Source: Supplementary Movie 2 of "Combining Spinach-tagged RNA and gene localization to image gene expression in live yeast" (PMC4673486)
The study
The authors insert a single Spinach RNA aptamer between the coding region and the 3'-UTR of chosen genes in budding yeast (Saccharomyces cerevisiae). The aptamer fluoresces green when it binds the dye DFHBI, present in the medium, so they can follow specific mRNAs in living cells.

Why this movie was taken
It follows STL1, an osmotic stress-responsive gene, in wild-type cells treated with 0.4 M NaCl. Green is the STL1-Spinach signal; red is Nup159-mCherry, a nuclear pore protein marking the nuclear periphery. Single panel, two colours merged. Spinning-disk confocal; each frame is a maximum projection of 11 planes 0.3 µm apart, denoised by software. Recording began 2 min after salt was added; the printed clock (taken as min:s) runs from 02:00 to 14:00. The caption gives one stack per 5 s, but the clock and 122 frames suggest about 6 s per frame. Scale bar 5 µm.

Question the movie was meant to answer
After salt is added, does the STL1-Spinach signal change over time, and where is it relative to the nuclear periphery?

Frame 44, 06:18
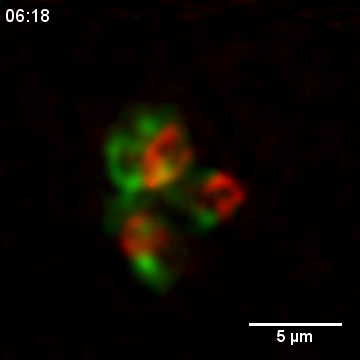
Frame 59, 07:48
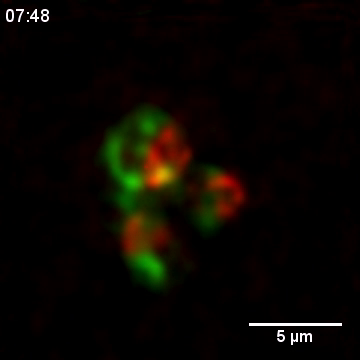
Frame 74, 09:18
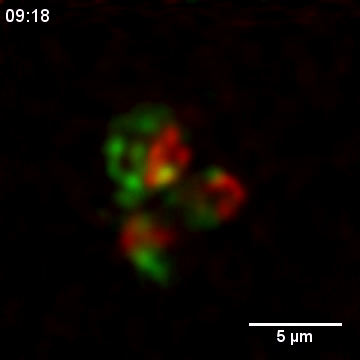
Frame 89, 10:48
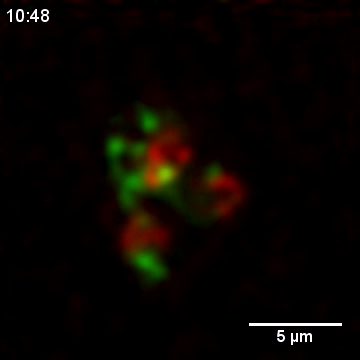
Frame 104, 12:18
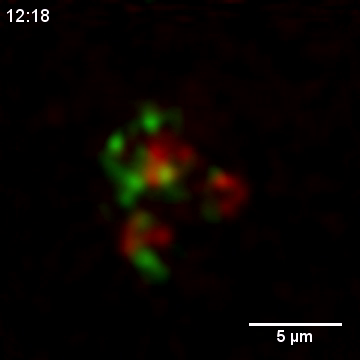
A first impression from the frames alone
A fixed Spinach focus at the nuclear envelope regains brightness in late episodes while haze and mCherry fall. Seen: the focus is weakest near 06:06, then stands out repeatedly, most strongly near 10:54 and 13:36. It holds its place beside the same dense Nup159 region while the cytoplasmic haze and Nup159-mCherry decline. Bleaching of a fixed structure should give only a fall, so the gains need new signal, fresh dye or a change in depth. Established: STL1 lies at the envelope in 0.4 M salt in other work, and Hog1-dependent genes fire minutes after salt. Inference: intermittent initiation, or batches of finished RNA held near pores before export, could produce the steps. A single 3' aptamer gives little signal per polymerase, so retained finished RNA may contribute more than nascent RNA. Caution: cytoplasmic beads flicker too, and the site already held signal at 02:12.

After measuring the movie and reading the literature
A nuclear-edge RNA dot persists; its flickers are noise
In one yeast cell, a green RNA-reporter dot at the edge of the nucleus keeps its brightness and gains about 7 % late after salt, but its separate flickers are no larger than those of fixed pore proteins in the same movie, and the source paper already plots the late rise for this cell.

After salt, yeast switches on STL1, and this movie shows its Spinach-tagged RNA in green beside red nuclear pores. The first reader saw a green focus on the envelope of the largest cell regain brightness in episodes while everything else faded.

What cannot be tested comes first: there is no aptamer-free strain, no marked gene and no raw stack, so what the focus is and why it brightens remain inference.

The focus itself is real and stays put. It is brightest before 3 min and lowest at 06:06. From 10 min on it averages 7 % above its 6-10 min level, while the whole cell's green falls from 109 to 36 across the movie. That slow gain is clear in 1 of 3 nuclei here; the second is flat and the third declines. Two of six other green foci rise more, and four fall. Much of the visible gain is contrast, as the haze around the focus disappears.

The separate episodes do not survive a control. Fixed Nup159-mCherry patches gauge the noise of acquisition, denoising and projection. All seven flicker by 5.6-9.3 % on a similar time scale; the focus gives 8.4 %. After removing trends, its largest gain is 1.39-fold against 1.30-1.54 for the patches, and 10:54 and 13:36 stand only 1.9 and 1.7 s.d. above trend. No rhythm is detected.

The other movies do not clearly repeat it. Movie 1's threefold gain shows the measure works, but lies outside the pore ring in a single plane whose ring blurs. Movie 3's gain is weak and noisy.

The source paper plots this very cell. Fig. 2d's 3D nuclear trace is high early, moderate in the middle and high again at about 11.6 and 12.4-13.9 min. That agrees with a slow late rise, though not peak for peak: 10:54 is not prominent there. Against a second wave, population STL1 RNA peaks at 7 min and falls afterwards, while FISH still shows nuclear dots at 10-15 min. The nearest other paper, live PP7 imaging of the STL1 promoter, finds multiple peaks in a minority of traces, lasting minutes.

My best account, for this one cell, is a persistent RNA focus near the envelope, kept visible by dye exchange and continuing RNA, with ordinary measurement flicker on top. A green body that is not RNA, or a depth effect, remains possible. Bursting and retention at pores are neither shown nor excluded. Interest is low.

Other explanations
1. Intermittent initiation or batch retention giving discrete steps: about 8 %. For: separated late nuclear bands in Fig. 2d; two or more peaks in a minority of PP7 traces. Against: step size and time scale match 7 of 7 fixed red patches; no periodicity; PP7 peaks last minutes (expected transcript dwell 6.6 min in that 8-kb reporter), not tens of seconds. Not excluded below the noise floor.
2. Green structure that is not RNA (autofluorescent or dye-binding organelle) at the nucleus: about 17 %. For: chained beads and long-lived crescents, strong green at 02:00, faint green in untagged GAL1 cells with dye, Movie 1's spot outside the pore ring, and the same late rise in cytoplasmic beads. Against: authors show dependence on aptamer and induction for GAL1; 3D analysis scores nuclear signal in this cell.
3. Depth or focus drift, or projection, as main cause of the late rise: about 15 %. For: Movie 1's ring sharpness falls 0.7 to 0.45 as its spot rises; foci in one cell go both ways. Against in Movie 2: 11-plane projection, no correlation with red, fixed position, and a late rise in the authors' 3D trace.
4. Fading haze alone: explains most of the contrast gain, not the raw 7 %.

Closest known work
PMC4673486 (source, opened): same cell and signal, plotted in 3D in Fig. 2d; only the wording on the late rise is missing. PMC7311541 (opened at passages) is the nearest other paper: live PP7 reporter of the STL1 promoter after NaCl; 20-30 % of traces have two or more peaks, and transcription stops with Hog1 exit; differs in PP7 array, 8-kb reporter, salt dose and no pore marker. Left as new: nothing secure; a check that the short flickers equal the noise of fixed mCherry. PMC4661537 (opened at passages): Spinach signal lost under strong light returns by dye rebinding, in bacteria. PMC8016939 (opened at passages): DFHBI photophysics, not decisive. PMC3682539 (search abstract only): Hog1 acts on nuclear basket proteins.

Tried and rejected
Peak-following and fixed apertures both show the early maximum, mid low and late gain. Rejected: global lamp or focus flicker (no correlation with red or cell mean); clipping (none at the focus after 6 min); repeated frames (only the last in this movie, but 58 repeats in Movie 3); periodic bursts (p=0.31). Positive control: the same measure finds Movie 1's threefold gain. Negative control: 7 fixed mCherry patches; a limit is that red is brighter at some patches and a different channel, so it gauges rather than fixes the green noise floor. Earlier statement that both other movies repeat the gain was narrowed. The heat map was read by eye, not digitised. In or out of the nucleus cannot be settled in projection: green and red maxima overlap within about 2 px.

